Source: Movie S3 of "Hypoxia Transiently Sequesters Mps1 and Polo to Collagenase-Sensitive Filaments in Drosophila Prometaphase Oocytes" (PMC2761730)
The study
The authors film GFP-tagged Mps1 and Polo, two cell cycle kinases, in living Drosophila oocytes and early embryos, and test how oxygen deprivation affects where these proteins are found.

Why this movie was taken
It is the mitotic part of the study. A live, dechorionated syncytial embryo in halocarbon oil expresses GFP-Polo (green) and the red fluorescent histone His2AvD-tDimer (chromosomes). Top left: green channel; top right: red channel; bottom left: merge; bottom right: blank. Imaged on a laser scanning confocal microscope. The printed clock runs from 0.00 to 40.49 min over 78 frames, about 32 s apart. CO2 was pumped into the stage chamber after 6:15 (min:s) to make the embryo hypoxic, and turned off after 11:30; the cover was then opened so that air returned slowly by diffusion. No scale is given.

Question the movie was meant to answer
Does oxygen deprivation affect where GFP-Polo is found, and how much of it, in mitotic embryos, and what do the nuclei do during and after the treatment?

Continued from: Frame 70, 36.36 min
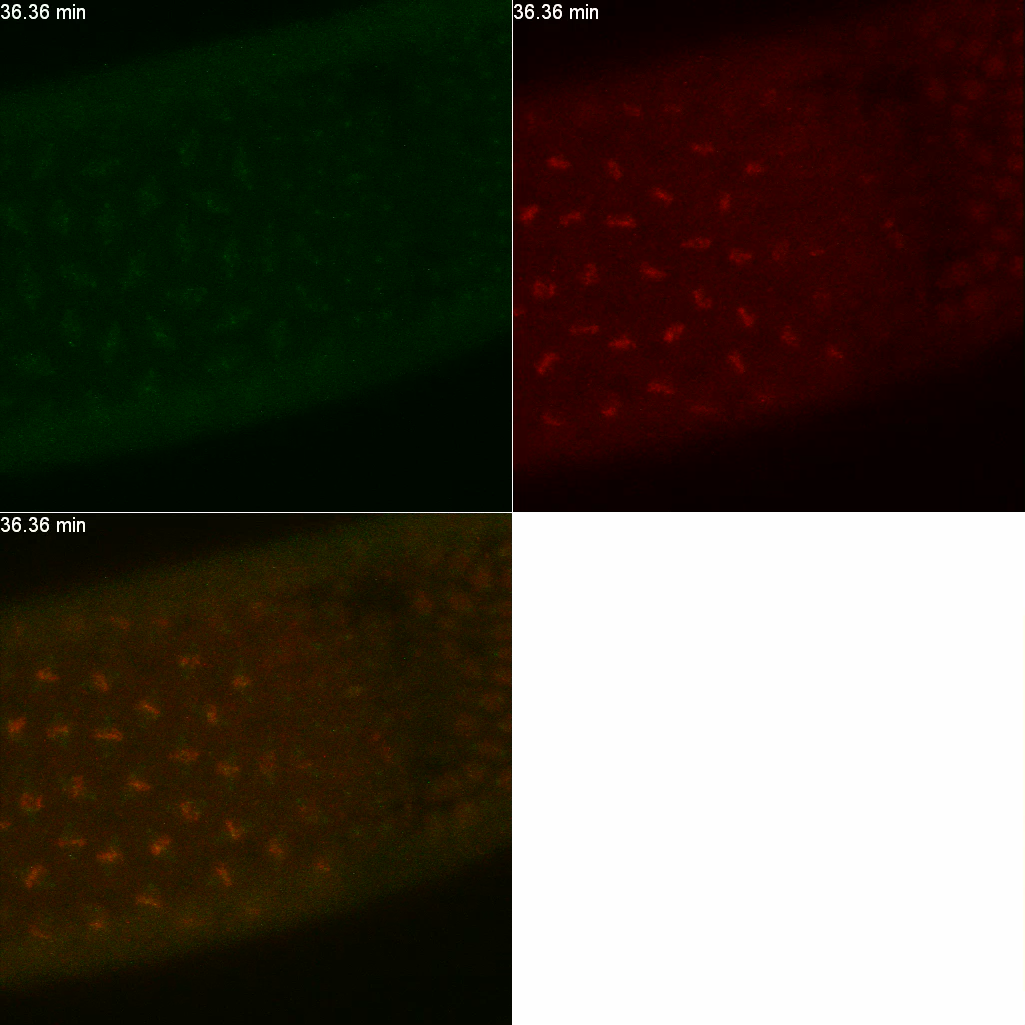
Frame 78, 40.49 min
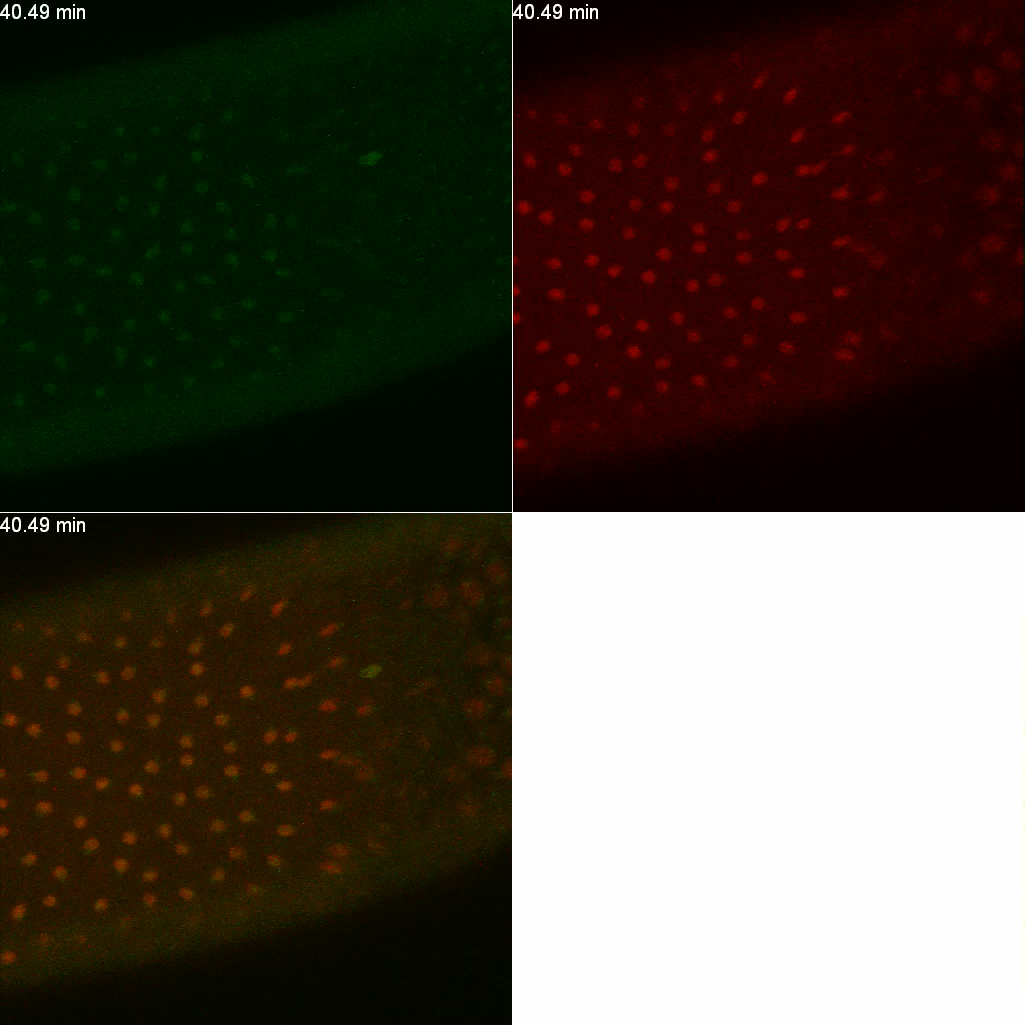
The embryo completes its first full division after hypoxia, so APC/C and separase work promptly once oxygen has returned. The plates persist until about 37.9 min, thicken around 38.4, and most sisters have parted by 38.9. Plates therefore hold for only about two minutes, close to the pace in air, which supports placing the delay in interphase. The daughters then move well apart and round up, giving many more, regularly spaced nuclei.

GFP-Polo repeats its exit sequence: it lines slender spindles between sisters near 39.5 min, then gathers over the daughter chromatin by 40.5. Its localisation is thus restored in these nuclei.

Recovery is incomplete near the sparse zone. Several figures there remain elongated, and one pair still appears joined, through later exit or perhaps chromatin bridges. A Polo-rich body with little His2AvD also brightens there. Its path joins that of the abnormal streak that appeared near 31 min, so it is probably the same object, never having divided: perhaps a degenerating nucleus. Beyond it, large, mottled nuclei remain in interphase or early prophase, still out of phase.

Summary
The embryo is a syncytium whose nuclei share one cytoplasm and divide in waves, driven by Cdk1 activation and ended by APC/C. In air, a mitotic exit wave crossed the region by about 1 min, interphase followed, and plates formed again from 5.7 min. GFP-Polo moved from spindles to daughter nuclei, then to paired puncta, probably centrosomes, and back to spindles.

After CO2 began (6.25 min), the leading nuclei still entered anaphase, but by about 9 min the rest stalled, and some bar-like plates loosened into ragged masses. By 11 min Polo had left the spindle haze and sharpened into chromosomal spots, probably kinetochores, with polar puncta. The spots peaked after CO2 ended (11.5 min) and lasted until about 15.5 min, while the poles drew in. Spindle Polo returned from 16.5 min, chromosomes aligned from about 19 min, and most sisters parted by about 22.5 min, in the reverse spatial order. After a long interphase, the recovered nuclei formed plates near 36 min and divided by 38.9 min. Daughters caught in anaphase at the front turned ragged instead of rebuilding nuclei, and that area stayed abnormal or out of phase.

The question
Yes for location; for amount, locally. Hypoxia shifts GFP-Polo from spindles to discrete spots over arrested chromosomes, probably kinetochores, while polar puncta persist: compare 8.25 with 11.11 and 12.92 min. The spots become about half as bright again by 12.92 min although His2AvD dims, so Polo is probably enriched there; the mean GFP of the field stays nearly constant, which suggests redistribution rather than new protein. The shift reverses by 18.08 min, and Polo follows its normal exit sequence at 24.61 and 40.49 min. No filaments like those in the study's hypoxic GFP-Polo oocytes are seen. The nuclei arrest mainly before anaphase, consistent with the known checkpoint-dependent hypoxic arrest (PMC1343549), then align, divide, and later complete another division, though not uniformly across the embryo. Without kinetochore or microtubule markers the exact site is unproven. One embryo without an air-only control cannot separate hypoxia from CO2 acidification.

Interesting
First, recovery ran opposite to the original wave: nuclei far from the stalled front split first (22.5 to 24.61 min). Oxygen may return unevenly, or cell cycle stage at arrest may set recovery speed. The order is fairly certain, the cause is not. Varying the reoxygenation direction with an oxygen sensor and a Cdk1 reporter would test it.

Second, the interphase after recovery was long, with plates nearly fourteen minutes after sisters parted against about six in air, yet plate duration was near normal. Hypoxia may slow replication or cyclin B build-up, beyond normal lengthening. I am moderately sure it exceeds that. Stage-matched air controls with PCNA and Cdk1 reporters, and *chk1* (*grapes*) mutants, would test it.

Third, nuclei caught during exit stayed small under CO2, then from about 17 min gained Polo over irregular chromatin, as if returning to mitosis without interphase; that area later became sparse, with a Polo-rich body and possible bridges (40.49 min). Arrest in anaphase or telophase may be more damaging. I am unsure, because focus and flow interfere. Three-dimensional tracking with lamin and tubulin markers would test it.

